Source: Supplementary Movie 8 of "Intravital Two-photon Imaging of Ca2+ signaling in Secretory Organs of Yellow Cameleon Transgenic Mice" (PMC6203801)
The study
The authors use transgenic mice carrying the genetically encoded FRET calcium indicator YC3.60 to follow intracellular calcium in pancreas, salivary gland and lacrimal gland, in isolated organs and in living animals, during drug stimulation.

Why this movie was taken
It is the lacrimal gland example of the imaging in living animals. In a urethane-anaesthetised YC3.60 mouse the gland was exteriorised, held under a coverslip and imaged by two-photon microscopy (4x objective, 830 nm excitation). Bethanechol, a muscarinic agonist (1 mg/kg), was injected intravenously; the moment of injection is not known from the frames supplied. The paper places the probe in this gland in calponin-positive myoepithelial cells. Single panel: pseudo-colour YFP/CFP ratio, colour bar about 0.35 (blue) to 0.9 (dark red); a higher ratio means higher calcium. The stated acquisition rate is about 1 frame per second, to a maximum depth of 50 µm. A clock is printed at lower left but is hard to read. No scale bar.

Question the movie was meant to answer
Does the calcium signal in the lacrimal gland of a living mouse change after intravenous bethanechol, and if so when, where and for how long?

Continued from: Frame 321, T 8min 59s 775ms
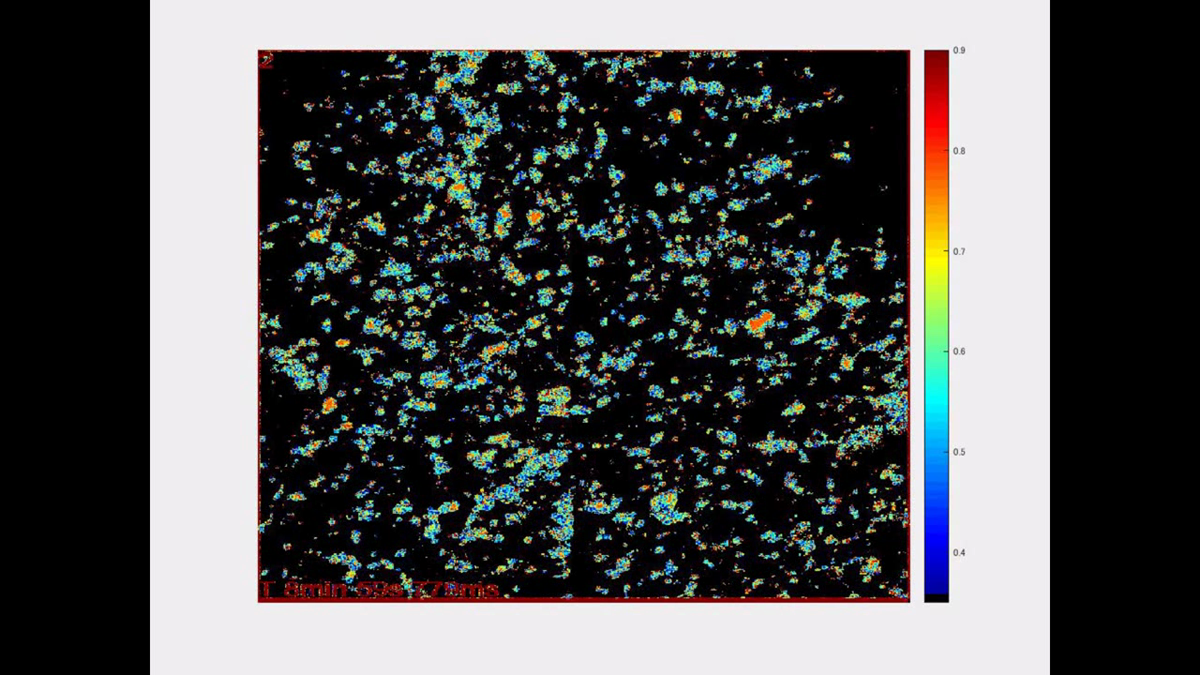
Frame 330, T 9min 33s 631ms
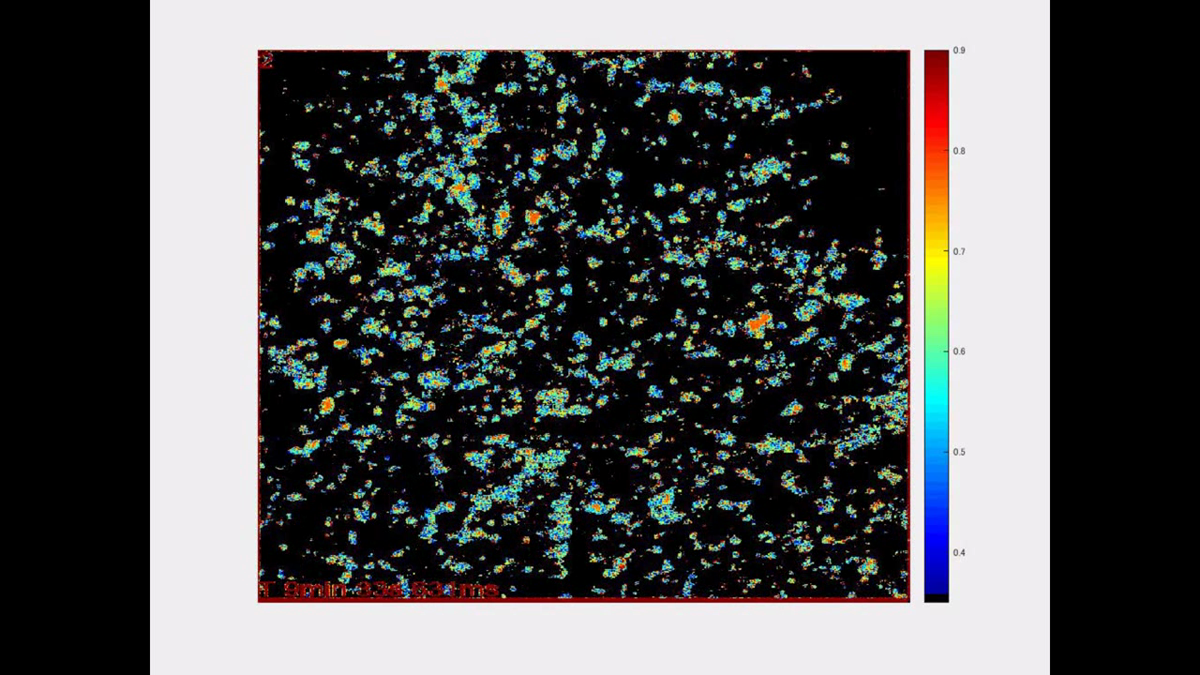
The gland stays at resting calcium about 4 min 46 s after the injection label appeared, with a typical ratio near 0.58 and no new shared response among the probable myoepithelial groups. They stay compact, with only a slight leftward drift and little change in spacing, so this quiet view is harder to blame on motion and gives no sign of squeezing.

The two patches that strengthened last time both fall back: the elongated one left of centre loses about half of its high core, and the isolated one at the left returns from about 0.76 to its usual level near 0.74. A few small cores in the branched upper-left group and one toward the lower right gain, as the large central group loses high spots. Brief release in single cells could do this, but noise is enough to explain it. The isolated patch's long-lasting high ratio could be prolonged weak activity or fixed autofluorescence. Transients shorter than the 17-second updates remain untested.

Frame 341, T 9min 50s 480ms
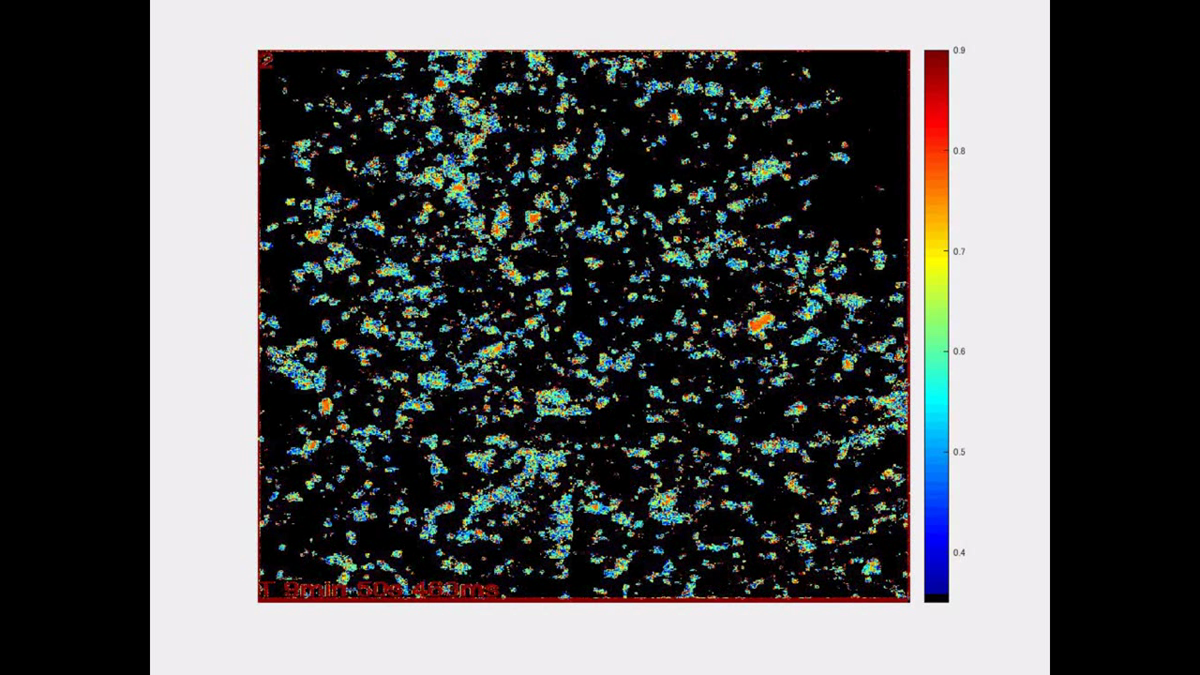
The gland is at resting calcium about 5 min 3 s after the injection label appeared. The typical ratio is about 0.575, as low as at any time in the movie, and patches barely move, so neither delayed muscarinic recruitment nor squeezing is evident.

The elongated patch left of centre keeps only a small core near 0.75 while the patch as a whole goes on falling, from about 0.69 at 9 min to 0.59. Clearance of calcium after a brief local release could do this, but updates 17 seconds apart cannot separate that from noise or refocusing. The lower-right corner group and a small patch near the foot of the lower-central strand also lose their high cores. These losses share the direction of the slight overall fall, which could reflect settling calcium, a small focus change or gradual bleaching of the probe. The isolated left patch and the long-standing right one stay near 0.75; the right one looks slimmer without recruiting neighbours, which more likely reflects slight motion or depth change than calcium.

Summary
The lacrimal gland's acini secrete tears and are wrapped by contractile myoepithelial cells, where the paper places YC3.60. In exocrine glands generally, muscarinic agonists act through Gq and IP3 to release stored calcium, and calcium entry sustains the rise. In myoepithelial cells that should promote squeezing.

From 0 to 4 min 47 s the typical ratio of the probable myoepithelial patches stayed flat near 0.58, while a few isolated patches sat near 0.75 to 0.8. The injection label appeared at about 4 min 47 s. By 5 min 4 s the typical ratio was about 0.63, with a rise in almost every region, as the gland jolted. It stayed raised at 5 min 20 s (0.61), 5 min 37 s (0.62, strongest at the lower right) and 5 min 54 s (0.60), and was close to rest by 6 min 11 s. The lower-central strand came down more slowly, over about two minutes. A smaller rise at about 7 min 18 s (0.605) coincided with another jolt and was gone at the next update. A small excess of about 0.01 lingered until 8 min 26 s, and the ratio then returned to its resting level. Patches did not draw together consistently.

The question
Yes, with limits. After intravenous bethanechol the ratio rises modestly, by about 0.03 to 0.05, within one 17-second update of the label. It is widespread but uneven, and it lasts about one minute. Motion smears two of the four raised updates and makes the regional peaks near 0.85 to 0.9 unreliable. The rise is also present in compact patches at 5 min 20 s and 5 min 54 s, matched patches share it, and the long-standing high patches as a group do not rise, so smearing alone cannot explain it. A focus change cannot be fully excluded. In the paper's salivary gland movie the same measure rises by a similar amount after bethanechol, but decays more slowly. A later article reports that the source study found cholinergic calcium rises in lacrimal myoepithelial cells [PMC8626846]; cultured rat lacrimal myoepithelial cells, by contrast, did not respond to methacholine beyond vehicle [PMC8458779]. Acinar calcium is not tested, because the dark gaps carry no usable probe signal, and transients shorter than 17 s could be missed.

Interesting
The response is patchy in time: the lower right peaks at 5 min 37 s and is near rest at 5 min 54 s, when the upper left and centre are still raised. Uneven perfusion, different receptor sensitivity or residual motion could cause this. Faster imaging with a calcium-insensitive reference label would tell.

A few patches, notably one at the right and one at the left, kept a high ratio for nearly ten minutes and showed no clear response to the drug. They could be autofluorescent deposits, or cells whose probe is already near saturation. Emission spectra, probe-negative littermates and calcium chelation would separate these.

The gland jolted repeatedly after the injection label, whereas earlier drift was slow. Injection handling, breathing, or bethanechol's effects on other smooth muscle are possible, and local contraction is less likely because spacing is largely kept. Saline injection, atropine and respiration recording would test it.

At 8 min 9 s a patch at the left looks ring-like around a dark centre. It could be myoepithelial processes around an acinus, as the branching cells in the paper's ionomycin movie of this gland suggest, but confidence is low because thresholding and focus shape such outlines. Higher-magnification z-stacks with calponin and acinar markers would show whether it is.

